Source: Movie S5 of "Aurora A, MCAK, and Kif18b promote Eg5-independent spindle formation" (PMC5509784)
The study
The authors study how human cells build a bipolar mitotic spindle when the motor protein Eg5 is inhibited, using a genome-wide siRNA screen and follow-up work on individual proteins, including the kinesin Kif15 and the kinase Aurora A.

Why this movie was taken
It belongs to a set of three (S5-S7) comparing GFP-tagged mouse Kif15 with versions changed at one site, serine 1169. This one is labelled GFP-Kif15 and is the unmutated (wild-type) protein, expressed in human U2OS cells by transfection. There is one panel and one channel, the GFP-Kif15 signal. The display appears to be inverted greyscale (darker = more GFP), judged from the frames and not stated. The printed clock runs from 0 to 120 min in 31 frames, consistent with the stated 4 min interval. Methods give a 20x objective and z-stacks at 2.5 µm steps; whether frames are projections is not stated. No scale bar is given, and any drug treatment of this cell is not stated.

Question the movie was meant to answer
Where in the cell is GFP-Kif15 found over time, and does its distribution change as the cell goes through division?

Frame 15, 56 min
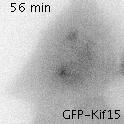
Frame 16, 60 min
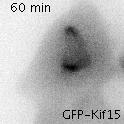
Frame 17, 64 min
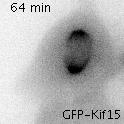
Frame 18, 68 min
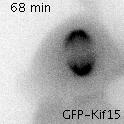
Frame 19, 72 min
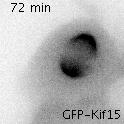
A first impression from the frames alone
Plus-end-directed Kif15 builds outward-convex polar caps and leaves the spindle centre poor. Seen: GFP-Kif15 first concentrates at two foci, then forms broad crescents with sharp outer edges, arms along the flanks and a paler middle, strong from 64 to 76 min. Known: Kif15 walks toward plus ends, and other work reports fairly uniform labelling along kinetochore fibres, so walking alone predicts no polar bias. Inference: the motor may be held where TPX2 is rich, carried poleward by flux, or simply follow microtubule density. The crescent shape could also mean that it favours the outer bundles of each half-spindle. Expression level, the mouse protein, or display clipping at the caps may exaggerate the bias.

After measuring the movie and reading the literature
Kif15 gathers near spindle poles in three cells
In three filmed human cells, one for each version of a fluorescent motor protein that walks away from the spindle poles, the protein was nevertheless concentrated near the poles; whether this goes beyond the density of the spindle filaments is suggested, not settled, because filaments were filmed only in one different cell.

The decisive test, a Kif15-to-tubulin ratio along the spindle of one cell, cannot be run: each movie has one channel. The cause of the pattern is therefore untested.

What is seen is clear. Kif15 walks toward plus ends, away from the poles, yet in the wild-type cell the GFP signal forms two outward-convex polar caps with a pale middle in 4 of 4 frames from 64 to 76 min. Pole-to-middle ratio, cytoplasm subtracted, is 1.94-2.63. At 56 and 60 min there are only foci and little or one-sided bias (0.94, 1.34). Both other Kif15 movies show the bias too: S1169A 2.81-3.56 and S1169D 3.07-4.17. That is 3 of 3 cells, one per construct.

The caps are saturated in the wild type. This lowers the measured bias rather than creating it, and S1169A shows the bias with 0-1 saturated pixels.

Do the caps simply follow microtubules? The only comparison is movie S1, one HeLa cell with GFP-alpha-tubulin, held in metaphase with MG132. It gives 1.13-1.31. Under cytoplasm subtraction, gain or gamma changes do not close the gap. But with only extracellular background removed, Kif15 is 1.32-2.31 and tubulin 1.09-1.16, and tubulin at gamma 2 rises to 1.20-1.36, overlapping all S1169A frames and one wild-type frame. Cell line, arrest and perhaps contrast differ. Kif15 beyond microtubule density is thus favoured, at about 50%, but not shown.

The first reader's further idea, a preference for outer bundles, is not supported in the wild type, where flank and core are about equal; the S1169D cell has slightly brighter flanks late in metaphase, so it stays open there.

The source paper prints the caps in Fig. 5c, plots only whole-spindle over cytoplasm, and calls the localisation normal. The nearest opened paper, PMC5405935, measures Kif15 from pole to pole and stresses an equatorial pool needing KBP and Ki67. PMC3965211 calls the labelling uniform along k-fibres and reports that TPX2 inhibits stepping. Frog Xklp2 at poles is known to me only by title.

Retention by TPX2, poleward transport, and overexpression beyond KBP and Ki67 are all possible and none was tested. What is left as new is a modest axial measurement that several unreadable Kif15 papers may already contain.

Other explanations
1. Microtubule density, with or without a display contrast difference (about 35%): for - tubulin is also denser near poles (1.13-1.31), gamma-2 tubulin overlaps S1169A and wild-type frame 17 under background subtraction, cell line and arrest differ; against - the cytoplasm-subtracted ranges do not overlap and S1169D is higher by both baselines. 
2. Display clipping alone makes the bias (about 5%): against - clipping lowers the ratio, and S6 shows the bias with 0-1 clipped pixels. 
3. Chromosomes excluding signal at the plate (about 10% as the main cause): for - a narrow pale stripe in S1169A at 52-60 min; against - tubulin shows only a shallow dip, and the wild-type and S1169D profiles fall well before the middle. 
4. Overexpressed mouse GFP-Kif15 exceeding equatorial partners KBP and Ki67 (contributor, about 30%, not exclusive): PMC5405935 ties an equatorial Kif15 pool to these; S8 compares constructs only with one another. Untested. 
5. Flux against tethering: inseparable at 4 min per frame.

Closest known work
Nearest opened: PMC5405935 (passages): endogenous Kif15 measured pole to pole by immunofluorescence in HeLa; the equatorial or chromosomal pool falls about 12% without KBP. Same axis and protein; differs in stressing the equator, and no polar-cap claim was seen in the passages. 
PMC3965211 (opened, passages): says hKif15 is uniform along k-fibres, citing earlier work, and TPX2 inhibits its stepping; differs, as these three cells are pole-biased. 
PMC11287020 (opened, passages): KIF15-microtubule colocalisation, no axial profile seen. 
Not readable: PMC2148133, known only by title from reference lists: frog Xklp2 at spindle poles; PMC4207087 and PMC3725213; PMC3492733. Not tried: PMC2836978, title in a check (TPX2 poleward transport). 
Left as new: only a small axial measurement of GFP-Kif15 against tubulin from another movie. The unreadable Kif15 localisation papers may already show it.

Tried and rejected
Outer-bundle preference: not supported in wild type (flank/core about 1). Against my rejection: S1169D just inside the peaks rises to 1.08, 1.19 in metaphase and 1.25 in anaphase (frames 12-14) and one flank reaches 1.35 (frame 13), after 0.52 and 0.77 earlier; so a hollow in that one cell is possible. 
Clipping as sole cause: rejected. Contrast (gamma) as part of the cause: not rejected. 
The narrow axial ratio (wild type 2.7-3.5) was dropped because its peaks are saturated. It falls to 1.65 and 2.28 in S1169A frame 17, at about anaphase onset; S1169D frame 14 is anaphase and gave 0.87 and 7.62 because the peak finder missed one half. Both left out of the metaphase set. A check ratios for frames 21-22 are not meaningful. 
Ranking of mutants: not claimed.

